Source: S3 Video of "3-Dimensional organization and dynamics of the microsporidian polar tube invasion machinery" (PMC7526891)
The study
Microsporidia are single-celled intracellular parasites whose spores hold a long, coiled polar tube, which is fired out to carry infectious material into a host cell. The authors use electron microscopy to map the tube inside resting spores and high-speed light microscopy to film germination in vitro in three human-infecting species.

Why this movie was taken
It is the live-imaging example for Anncaliia algerae. Purified spores (grown in Helicoverpa zea larvae) are mixed with germination buffer (glycine-NaOH pH 9.0, 100 mM KCl) on a poly-L-lysine-coated slide at 30°C; no host cells are present. Single panel, phase contrast, 60x oil objective, no fluorescent label, so grey levels are optical contrast only. Germination movies in the study were taken at 14-50 frames per second; the exact rate here is not given. Clock in seconds at top left; the file may hold or replay frames, so follow the clock. Scale bar 10 µm.

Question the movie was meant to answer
When a spore germinates, how do the polar tube's length and shape change over time, where does it leave the spore, and what, if anything, is seen at its far end?

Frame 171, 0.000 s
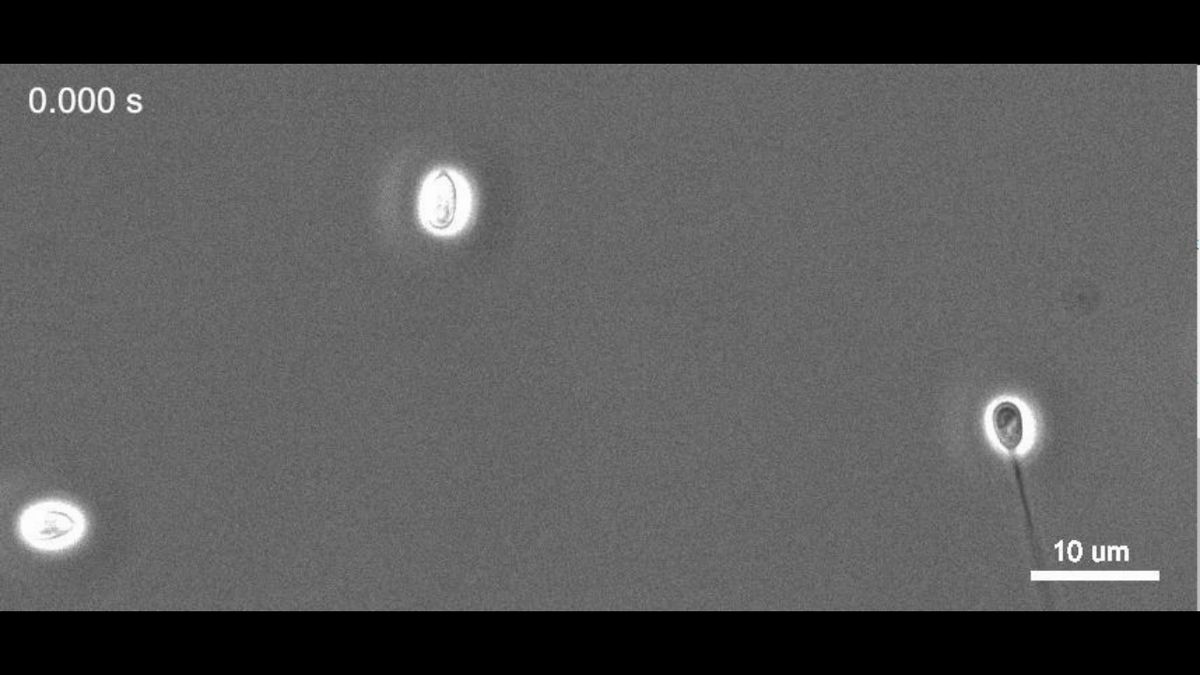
Each *Anncaliia algerae* spore is a walled, dormant parasite cell holding its sporoplasm (the infectious cytoplasm, with paired nuclei in this genus) and a polar tube coiled toward the posterior and attached at the apex through an anchoring disc. In the standard model, germination raises the internal pressure, probably through water influx. The wall then gives way at its thin apical end, the tube is thrown out, most likely by turning inside out, and the sporoplasm is driven through it, with the posterior vacuole thought to help push. Alkaline, potassium-rich buffer replaces host cues here, so the movie isolates the firing machinery itself: how fast the tube extends, where it exits, and what emerges at its tip.

The field holds spores in two states. Two are intensely phase-bright, meaning their contents are still dense and highly refractile behind an intact wall; neither shows an external tube, so they are unfired, though the buffer may already be priming them. The third has already germinated: its interior has gone phase-dark, consistent with lost or diluted contents, and a thin tube leaves its narrower end and runs more than 10 µm, out of view. Whether its cargo has finished passing through cannot be judged, since its far end is not visible.

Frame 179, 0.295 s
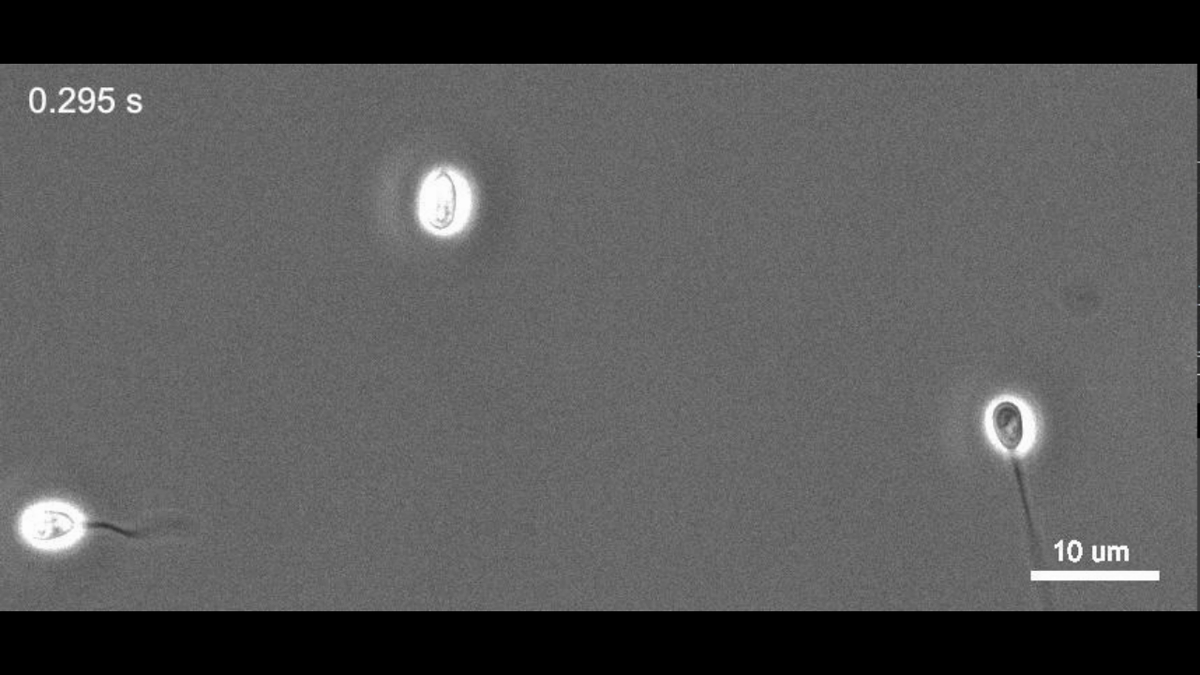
The spore at the left has germinated: its apical wall has given way and the polar tube is being driven out. No tube shows at 0.118 s, but by 0.177 s a straight stub of about 2 µm projects from one end, and by 0.295 s roughly 8 µm is visible, averaging about 50 µm/s over that last step. Such speed fits release of pressure already stored in the spore, not growth by assembly of new tube, although pressure itself is not visible here.

The emerging tube bends into a shallow wave, so it is flexible; drag on the advancing tip or its coiled packing could contribute. Its far part is faint, probably from fast motion or leaving the focal plane, so 8 µm may be an underestimate and no cargo can be identified at the tip. The spore stays phase-bright while its internal pattern shifts, suggesting that the tube and contents are rearranging but most of the dense contents, probably including the sporoplasm, remain inside. The other unfired spore stays dormant in the same buffer, so firing is not synchronous.

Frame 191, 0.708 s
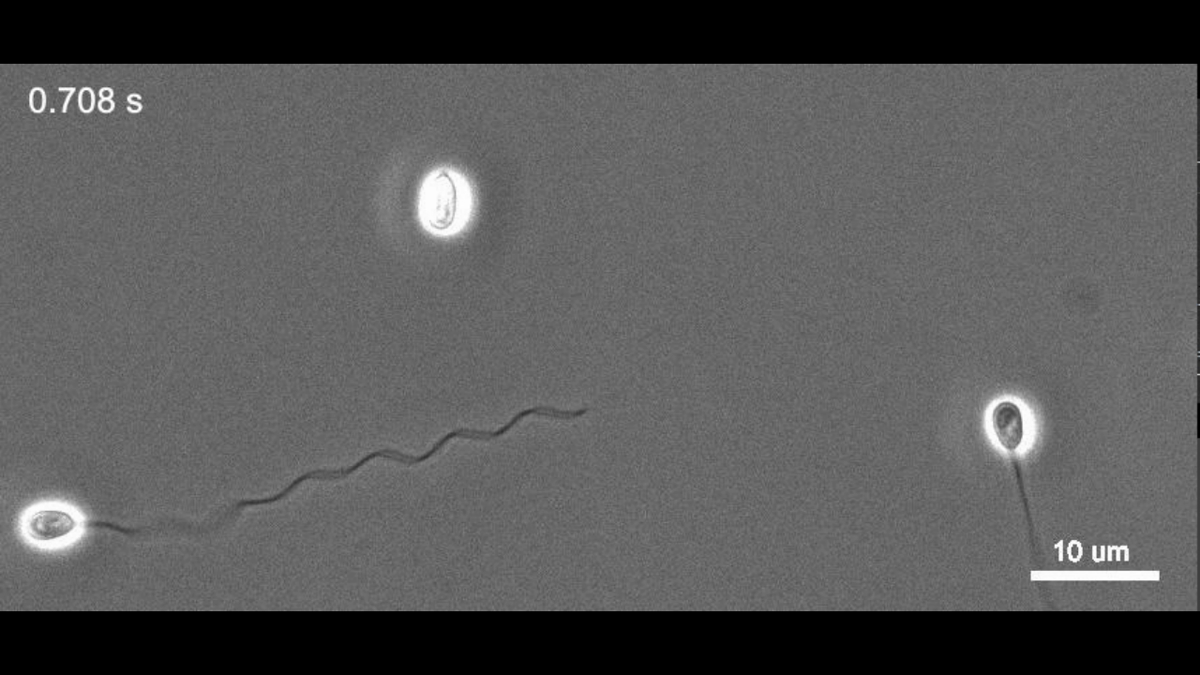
The spore is firing its polar tube fast but unevenly: the straight-line reach from its apex grows from about 8 to 40 µm in 0.41 s. Extension averages nearly 80 µm/s and is faster after 0.413 s than before, so the driving force shows no sign of running out.

The tube lengthens at its tip while the bends already laid down stay put, repeating roughly every 6 µm. This fits eversion, in which inner tube travels forward and turns out at the tip, better than a finished tube being pushed from its base, though inner tube is not resolved. The bends may reflect former coiling or buckling under drag; planar waves and a helix cannot be separated here.

The spore interior darkens progressively, clearly from about 0.47 s when some 20 µm of tube is out, suggesting that its dense contents are being diluted by water or leaving with the tube. No swelling marks cargo at the tip. The faint stretch near the spore stays faint when stationary, so defocus explains it better than my earlier suggestion of motion.

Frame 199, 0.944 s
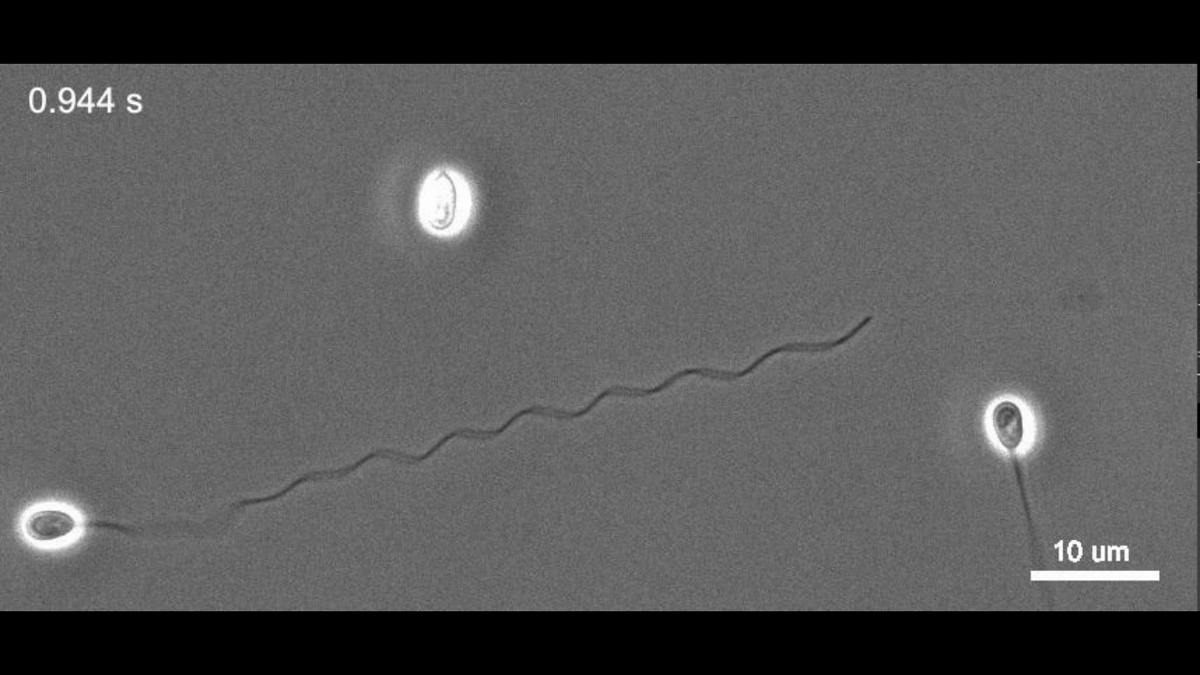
The tube is still everting under strong drive, with straight-line reach growing from about 40 to 64 µm in 0.24 s, or nearly 100 µm/s. Individual steps range from roughly 70 to 130 µm/s without a sustained slowdown, so viscous drag on the lengthening tube is not yet limiting, which fits growth confined to the tip with the laid-down wall at rest.

The older bends remain in place, further supporting eversion. If that is right, uneverted tube must slide through the stationary outer tube at about twice the tip speed. The newest bends are somewhat longer, roughly 6-8 µm, perhaps reflecting faster emergence or straighter tube packing.

The spore keeps its outline while its interior darkens further, suggesting that water or an expanding vacuole replaces departing material; neither is directly visible. The tip remains narrow, so no sporoplasm has visibly emerged. The neighbouring unfired spore remains dormant.

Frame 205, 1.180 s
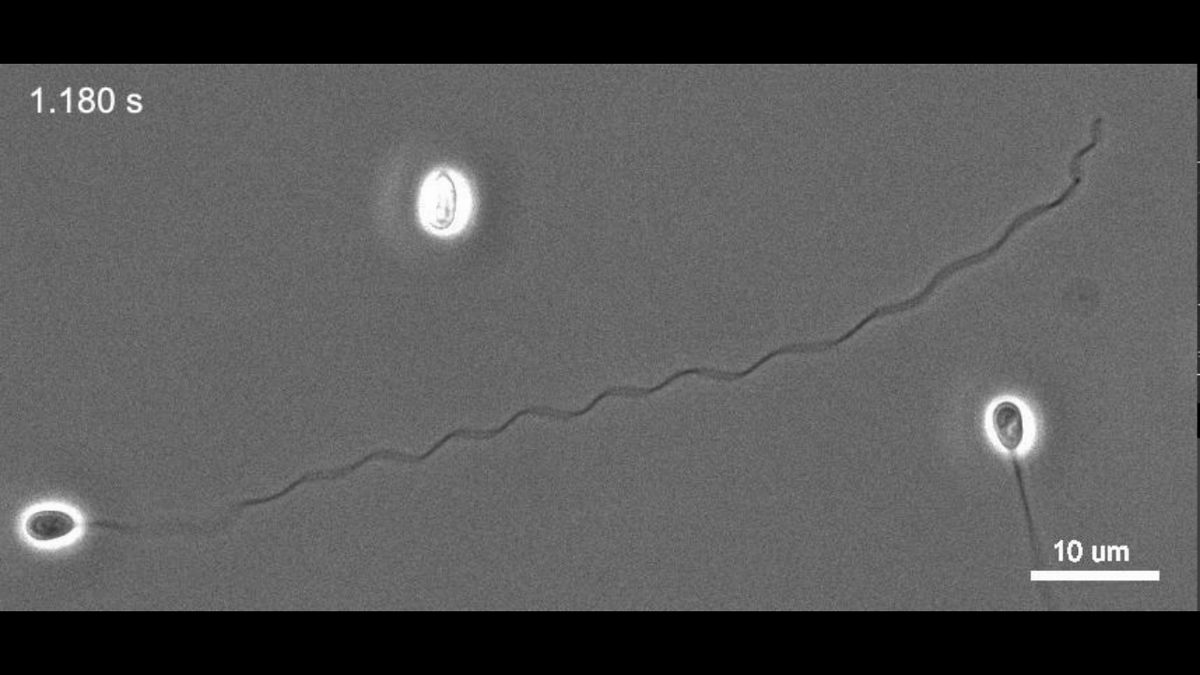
The tube is still everting, but its drive or the resistance it meets is changing. Straight-line reach grows from about 63 to 85 µm, yet tip advance falls from roughly 130 µm/s early in the interval to about 85 µm/s at its end. Some of that drop is path geometry: after a long, nearly straight stretch, the last 5 µm turns sharply and forms tight bends only 2-3 µm long. The kink lies where the tip was 0.06 s earlier, so new tube emerged beyond a fixed point. The tip probably met resistance, perhaps by touching the coated glass, or the last-packed tube is shaped differently; falling pressure could also contribute.

A small dark spot stays at the kink instead of travelling forward, so it is not evidence of cargo at the tip, and no sporoplasm has emerged. The spore interior darkens markedly while its outline holds, consistent with dense contents continuing to leave or become diluted, though their passage along the tube is unresolved.

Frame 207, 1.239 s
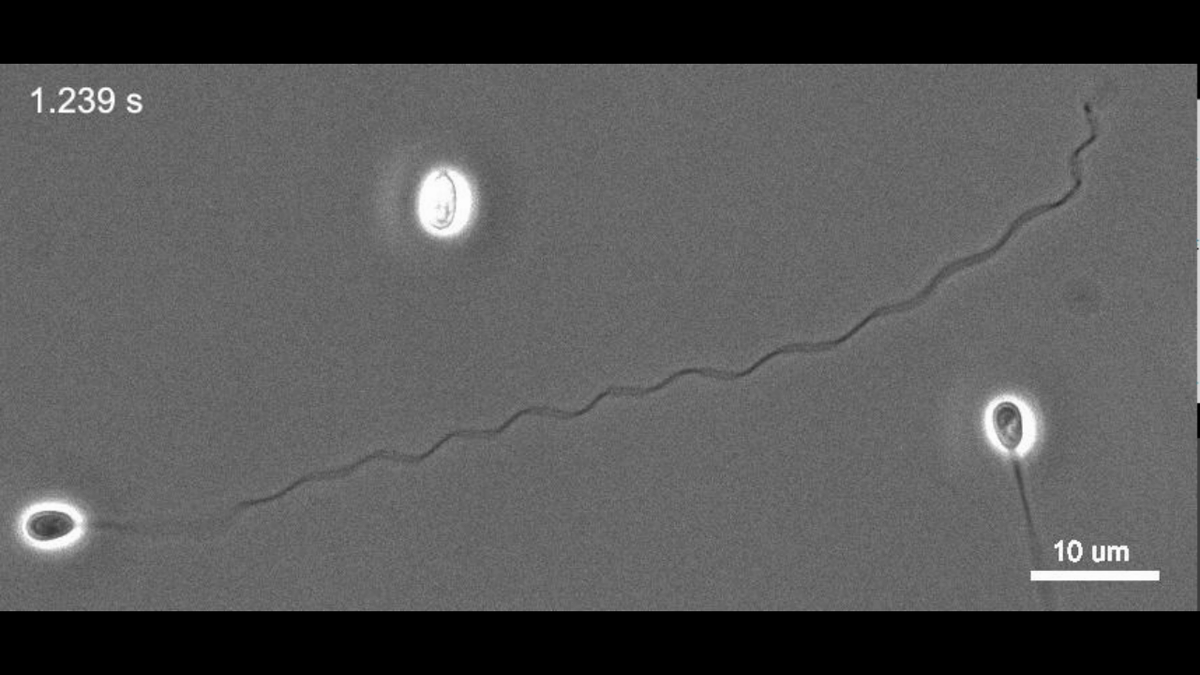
The polar tube is still extending, but its end is now turning out of the focal plane. The dark, sharply focused part gains only about 1 µm in 0.06 s, yet a faint trace runs a further 3 µm or so beyond it. If that trace is tube, the advance is about 4 µm, or 60-70 µm/s, a moderate fall from the 80-90 µm/s just before and not a stop. Falling pressure, a shrinking reserve of uneverted tube or resistance at the tip could each explain some slowing.

The last few micrometres also move: the kinked end shifts by about half a micrometre and the terminal segment swings sideways by about 1 µm, while the long wavy shaft holds its shape. The newest tube is therefore still pliable and not yet fixed in place, which makes firm adhesion of this end to the glass less likely. The dark spot at the kink has weakened, as expected of a sharply bent or tilted tube rather than lodged cargo.

The spore interior darkens only slightly and no sporoplasm is visible at the tip.

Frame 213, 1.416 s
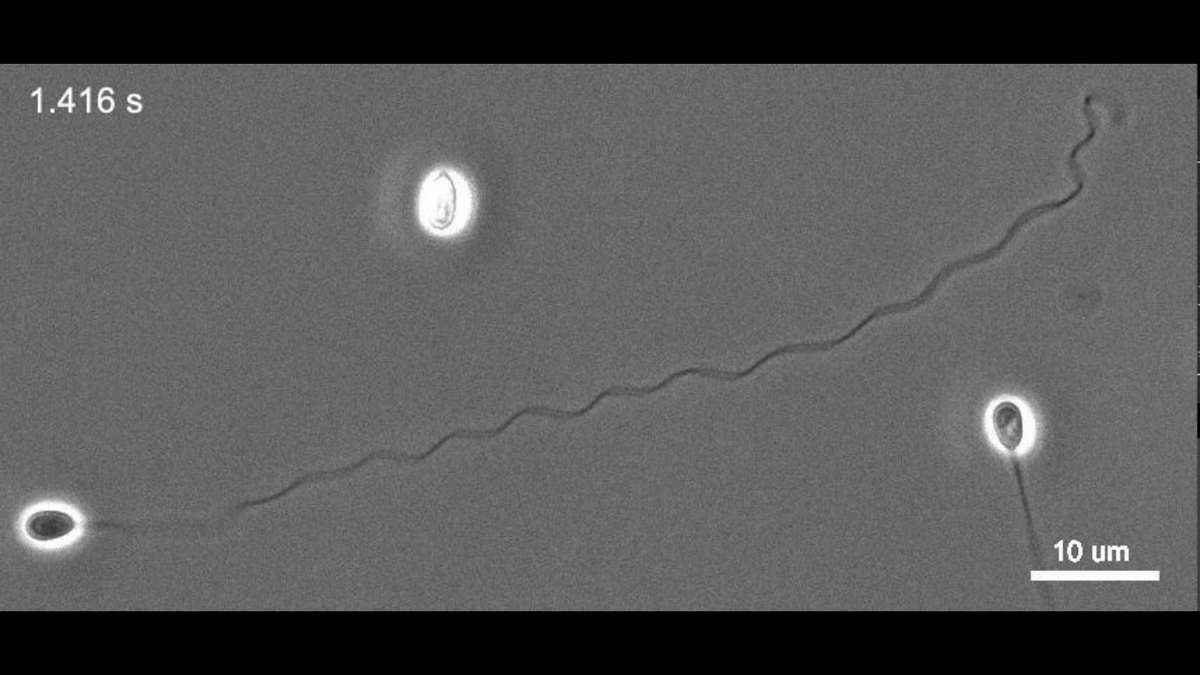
The polar tube has now almost stopped lengthening, and its end curls back into a hook. Tip advance was about 60 µm/s up to 1.239 s; over the next 0.18 s the visible path gains only about 1-3 µm, roughly 10-15 µm/s, while the out-of-focus end swings round toward the shaft. Eversion is therefore probably near its end, as expected if the uneverted tube is running out. Hooked ends are also known from extruded A. algerae tubes (PMC10468886).

The small dark patch 2-3 µm beside the hook was joined to it by a continuous faint arc at 1.357 s, so it is probably the tube's own end, partly out of focus. Some extension in depth may be hidden, and without a defined droplet, sporoplasm release cannot be claimed. The kinked segment shifts by only a few tenths of a micrometre, so the laid-down tube is essentially at rest.

The spore interior darkens only slightly further, so most of its loss of dense content, or dilution, took place while the tube was still extending.

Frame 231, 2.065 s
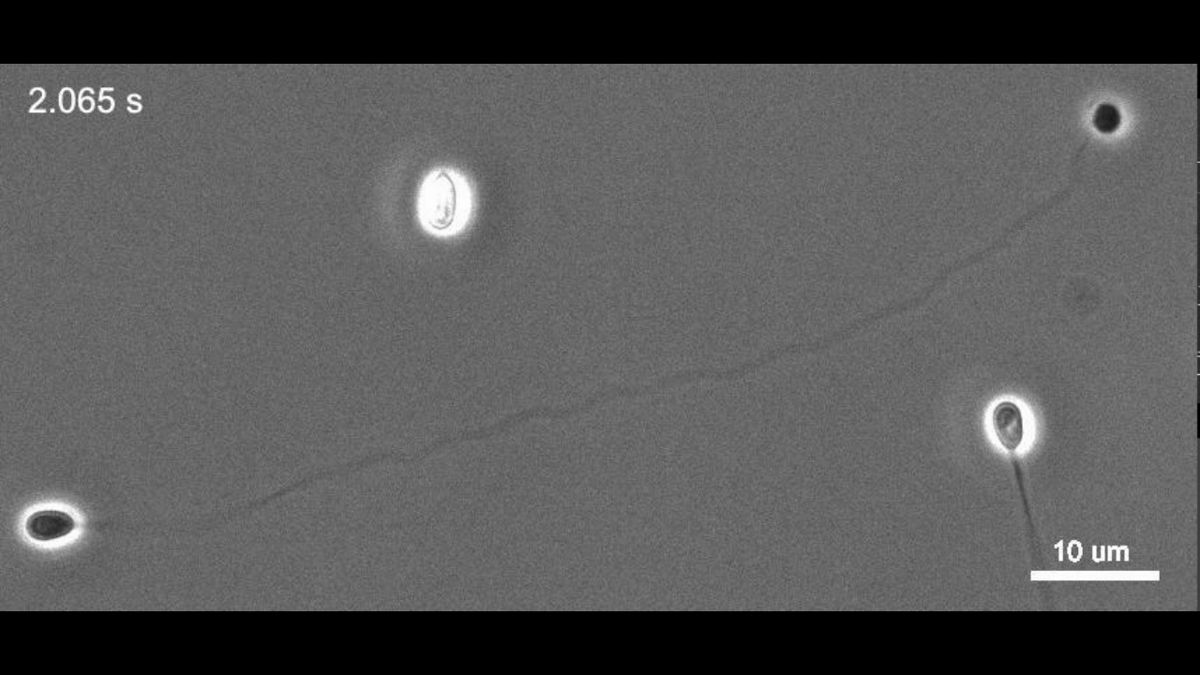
The spore has delivered its cargo: a compact, phase-dark body, almost certainly the sporoplasm, emerges at the far end of the polar tube. The hooked end first curls into a loop by about 1.53 s, then the whole tube lies still until 1.888 s. A faint body appears inside the loop at 1.947 s and is dense and about 2.1 µm across by 2.065 s. Its rounded shape fits membrane-bound cytoplasm recovering after squeezing through a narrow tube, although membrane and nuclei are not resolved.

As cargo emerges, the tube's contrast falls to about 40% and its waves flatten, while the neighbouring spore's tube stays unchanged. A general loss of focus is therefore excluded; dense material has probably left the lumen, though local lifting could add. The path between the same two points shortens by about 1%, perhaps through elastic recoil as it empties.

The spore was already dark and changes little now, so much of the cargo probably entered the tube before or during the pause. In the study's nuclear-label movie of another A. algerae spore, the nucleus likewise waits stretched near the far end of the tube for about 0.8 s, then leaves abruptly.

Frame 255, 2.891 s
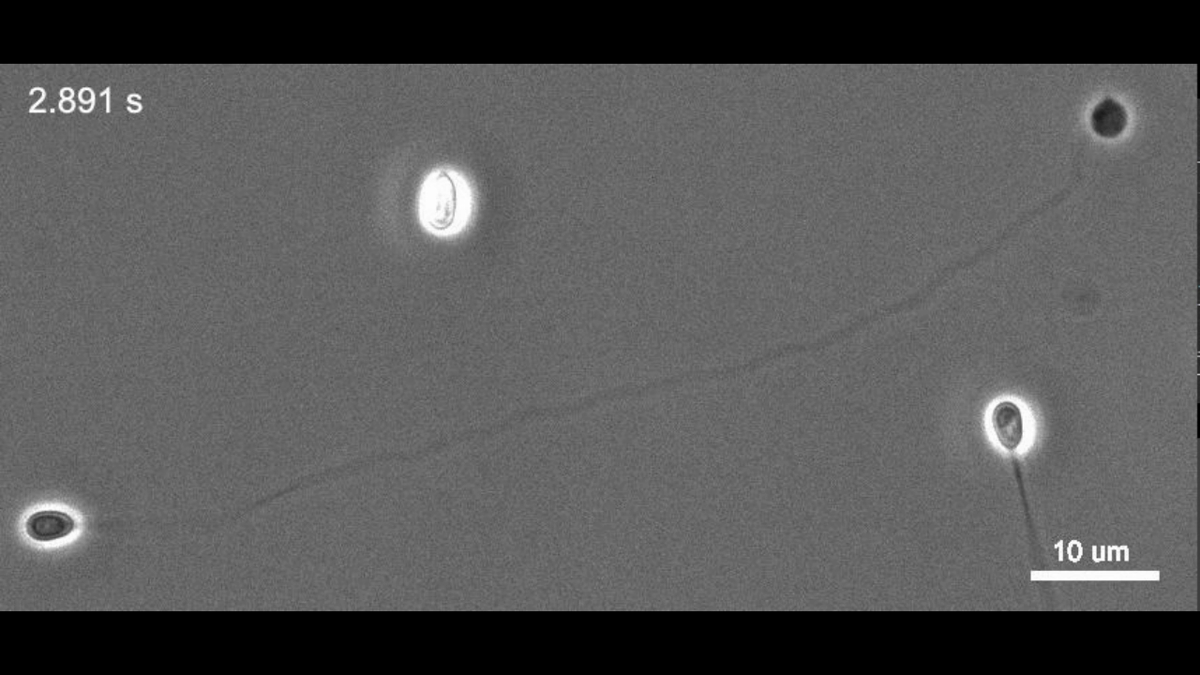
The delivered sporoplasm is now swelling outside the tube: its width grows steadily from about 2.1 to 2.7 µm over 0.8 s, roughly doubling its volume if it stays spherical, and its interior turns from evenly dark to patchy and slightly paler. Enlargement with falling phase density suggests water uptake after confinement, although flattening on the glass or some late-arriving cargo could contribute. In another microsporidian, Nosema bombycis, new sporoplasms also enlarge and round up, over minutes (PMC10865828). The body stays near the tube end and keeps a compact outline, which argues against bursting. A small point appears on its outer side from about 2.2-2.3 s, possibly the hooked tube end or a fold of its surface.

The polar tube's waves relax a little more by about 2.12 s, then its shape and low contrast hold. This fits an emptied tube that has finished relaxing; there is no renewed eversion.

Back in the spore, the interior becomes paler in its centre, with a darker rim inside the intact wall. Residual contents are still diluting or rearranging, and the pale centre may be the expanded posterior vacuole, which stays in the empty spore in N. bombycis (PMC10865828), though no membrane identifies it here. The neighbouring spore remains unfired.

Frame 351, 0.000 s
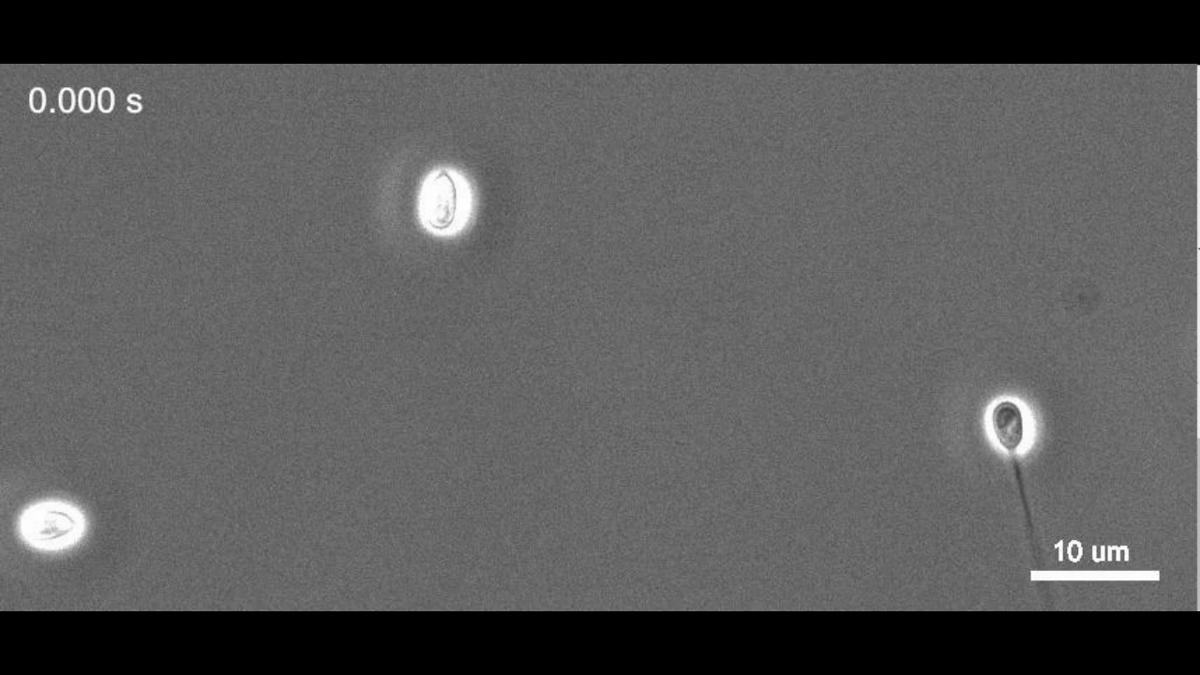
No new germination has happened: the clock returns to 0.000 s and the recording starts over, slowed, with the same spore intact, phase-bright and without a tube. A spent spore cannot rewind its tube or recover its sporoplasm, so this is a replay, not a reversal or a second firing.

The return does set the spore's two states side by side. A dense, refractile cell becomes a dark shell with a paler centre in under 3 s, while its wall keeps roughly the same shape. Any slight narrowing is unreliable because the phase halo hides the bright spore's true edge. The fired shell's dark interior is about 3.7 by 2.3 µm, yet its tube reached about 85 µm, over 20 spore lengths. The delivered body, if spherical, held less than half the shell's volume when it first rounded up at 2.1 µm but would nearly match it at its final 2.7 µm. That supports swelling or flattening after exit, since the spore also housed the tube and vacuole.

